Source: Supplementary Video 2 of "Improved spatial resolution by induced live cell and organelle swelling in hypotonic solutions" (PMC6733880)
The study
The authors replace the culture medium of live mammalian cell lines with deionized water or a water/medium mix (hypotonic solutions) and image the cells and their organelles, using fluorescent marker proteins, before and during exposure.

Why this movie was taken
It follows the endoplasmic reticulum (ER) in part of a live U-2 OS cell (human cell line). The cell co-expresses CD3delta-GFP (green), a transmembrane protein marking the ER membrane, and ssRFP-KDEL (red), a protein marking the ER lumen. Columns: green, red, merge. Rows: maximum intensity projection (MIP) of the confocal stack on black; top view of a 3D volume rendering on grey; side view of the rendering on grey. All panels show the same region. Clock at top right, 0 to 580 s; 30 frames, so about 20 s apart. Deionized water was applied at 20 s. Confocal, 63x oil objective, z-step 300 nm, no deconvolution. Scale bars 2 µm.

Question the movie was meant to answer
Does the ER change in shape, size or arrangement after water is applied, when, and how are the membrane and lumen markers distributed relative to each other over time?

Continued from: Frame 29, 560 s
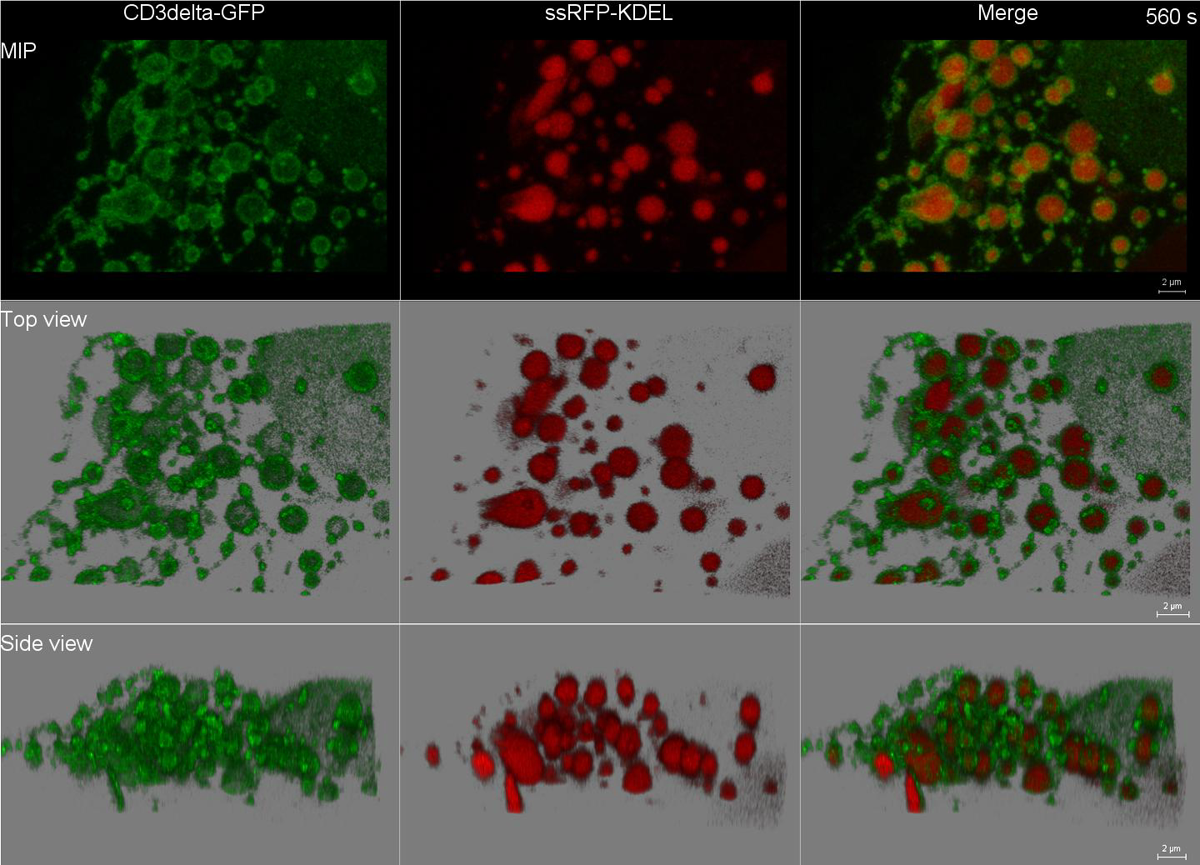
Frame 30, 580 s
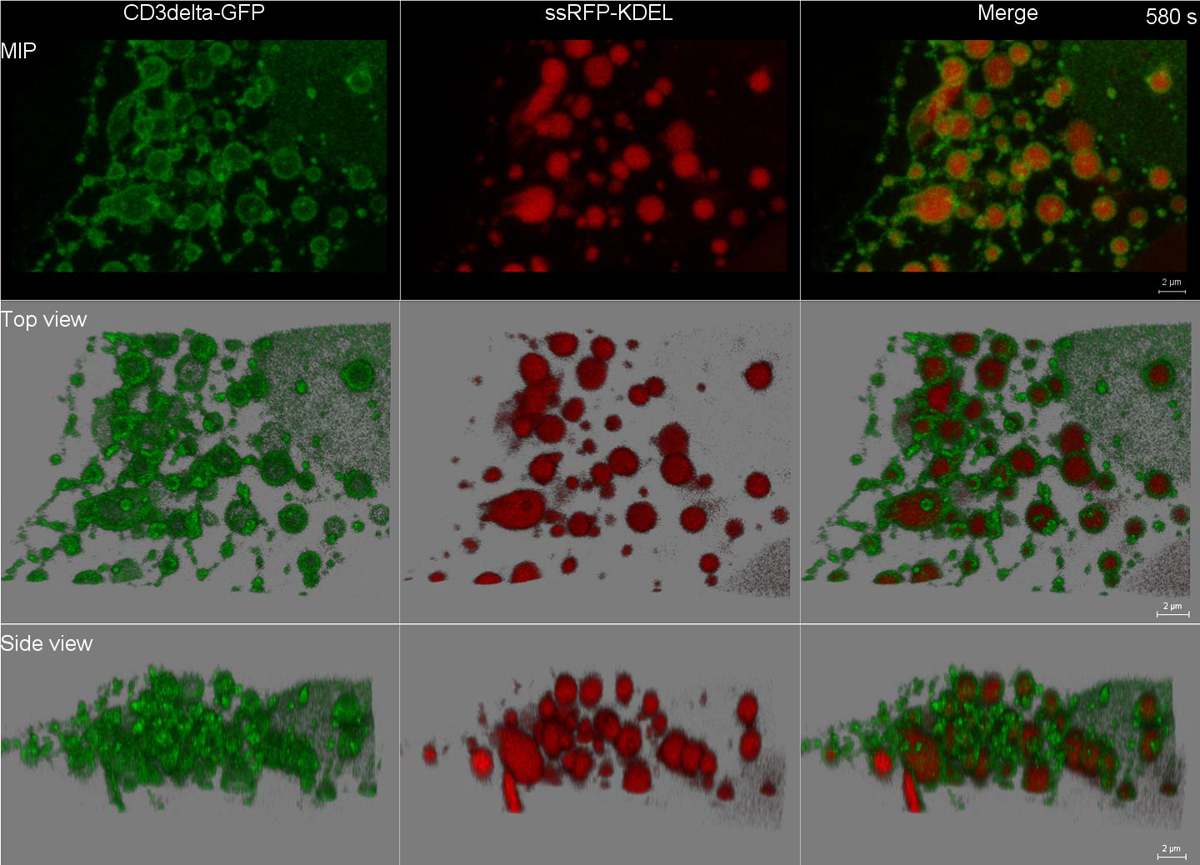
The ER ends the movie mostly as rounded, membrane-bounded compartments, with little change in arrangement over this last step. CD3delta-GFP still rims most KDEL-filled lumens, the teardrop keeps its tail, and the abutting pair remains unmerged. The peripheral patch still holds its KDEL rod within a CD3delta-GFP-outlined, sheet-like remnant, so the conversion is incomplete.

At the cell edge, fine CD3delta-GFP strands join beads again in places, including a fairly straight run between beads near the teardrop. The loss of continuity noted at 560 s was therefore partly a detection limit or reversible: beaded tubules persist, and complete scission is unproven.

The largest round body continues its gradual dimming: KDEL falls a little further and its CD3delta-GFP rim is now barely detectable, while its neighbour keeps both signals. Uniform bleaching would not spare the neighbour. Because membrane and lumen signals fade together, loss of luminal protein through an intact membrane is not enough; membrane may also be leaving this body, or it may be imaged less well beside the advancing nucleus. It does not visibly burst, and overall ER height stays steady.

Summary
The ER of this U-2 OS cell begins as a continuous membrane network enclosing a shared lumen, with fine peripheral polygons grading into a dense inner mesh. Water applied at 20 s probably enters the cytosol and ER by osmosis. From 40-80 s, ssRFP-KDEL becomes uneven along tubules still traced by CD3delta-GFP. Lumen gathers into beads by about 120 s and rounded swellings by 140-160 s. These become fewer and larger, probably as thin tubules drain into wider neighbours: the largest round one reaches about 2.4 µm by 260-320 s, and a lobed one nearer the edge is bigger still. By 300-320 s, CD3delta-GFP rims resolve around KDEL-filled interiors.

Later change is mainly remodelling. ER height rises about 13-18% by 40 s, then declines as ER thins at one cell face, and levels off by 480 s some 10-15% below its starting value, though dimming may exaggerate this. The nuclear margin advances about 3 µm toward the almost fixed cell edge after about 260 s, and ER bodies shift with it. Peripheral tubules gather into a strand (440-480 s), then bead. At 580 s, separate-looking vesicles dominate, but fine strands and a sheet-like remnant persist, so complete fragmentation is unproven.

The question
Yes: the ER changes in shape, size and arrangement, starting within 20-60 s of water. The two markers trace the same tubules at 0 s, separate along tubules by 80-160 s, and from about 320 s show membrane rims around filled lumens, with membrane-only links between (320, 480 and 580 s). The movie answers shape, timing and marker distribution clearly. It answers size partly: individual compartments visibly dilate, but total ER volume and membrane area are unmeasured. It does not settle whether vesicles are disconnected, since links may be undetectable. This movie alone has one cell, no untreated control and no recovery. The paper's other movies help with cause and reversibility: a HeLa cell's ER in medium stays a network for about 50 s, and a COS-7 cell's ER beads in water and is a network again by 15 min after medium returns. Hypotonic medium also turns COS-7 ER into giant vesicles (PMC11069511). Reversibility of this later U-2 OS state remains untested.

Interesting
First, the nuclear envelope, normally continuous with the ER, shows no obvious ballooning: the presumed nucleus keeps a smooth CD3delta-GFP covering with weak KDEL at 320-580 s, although one rimmed KDEL body lying over it could be ER or a local bulge. Yet its margin spreads outward, so the whole nucleus may be swelling or shifting; other mammalian nuclei enlarge in hypo-osmotic medium up to a limit (PMC10850064). Lamina and LINC complexes may restrain the two membranes. Confidence is moderate for no ballooning, low for nuclear swelling. Test with a nuclear-envelope marker, whole-nucleus imaging, and LINC or lamin depletion.

Second, the largest round body and its neighbour touch from about 400 s without visible fusion, and from 480 s KDEL and the CD3delta-GFP rim both fade in the former only. They may be separate compartments, one losing content and membrane, or the fading may be optical. Confidence is moderate for non-fusion, low for leakage. Test by photobleaching one and following exchange, plus a lumen marker of different size.

Third, peripheral tubules gather into a strand, bead, and partly rejoin, suggesting zipping followed by tension-driven pearling. Confidence is moderate for beading, low for mechanism. Test with faster super-resolution imaging, membrane-tension probes, and altered reticulon, atlastin or microtubules.

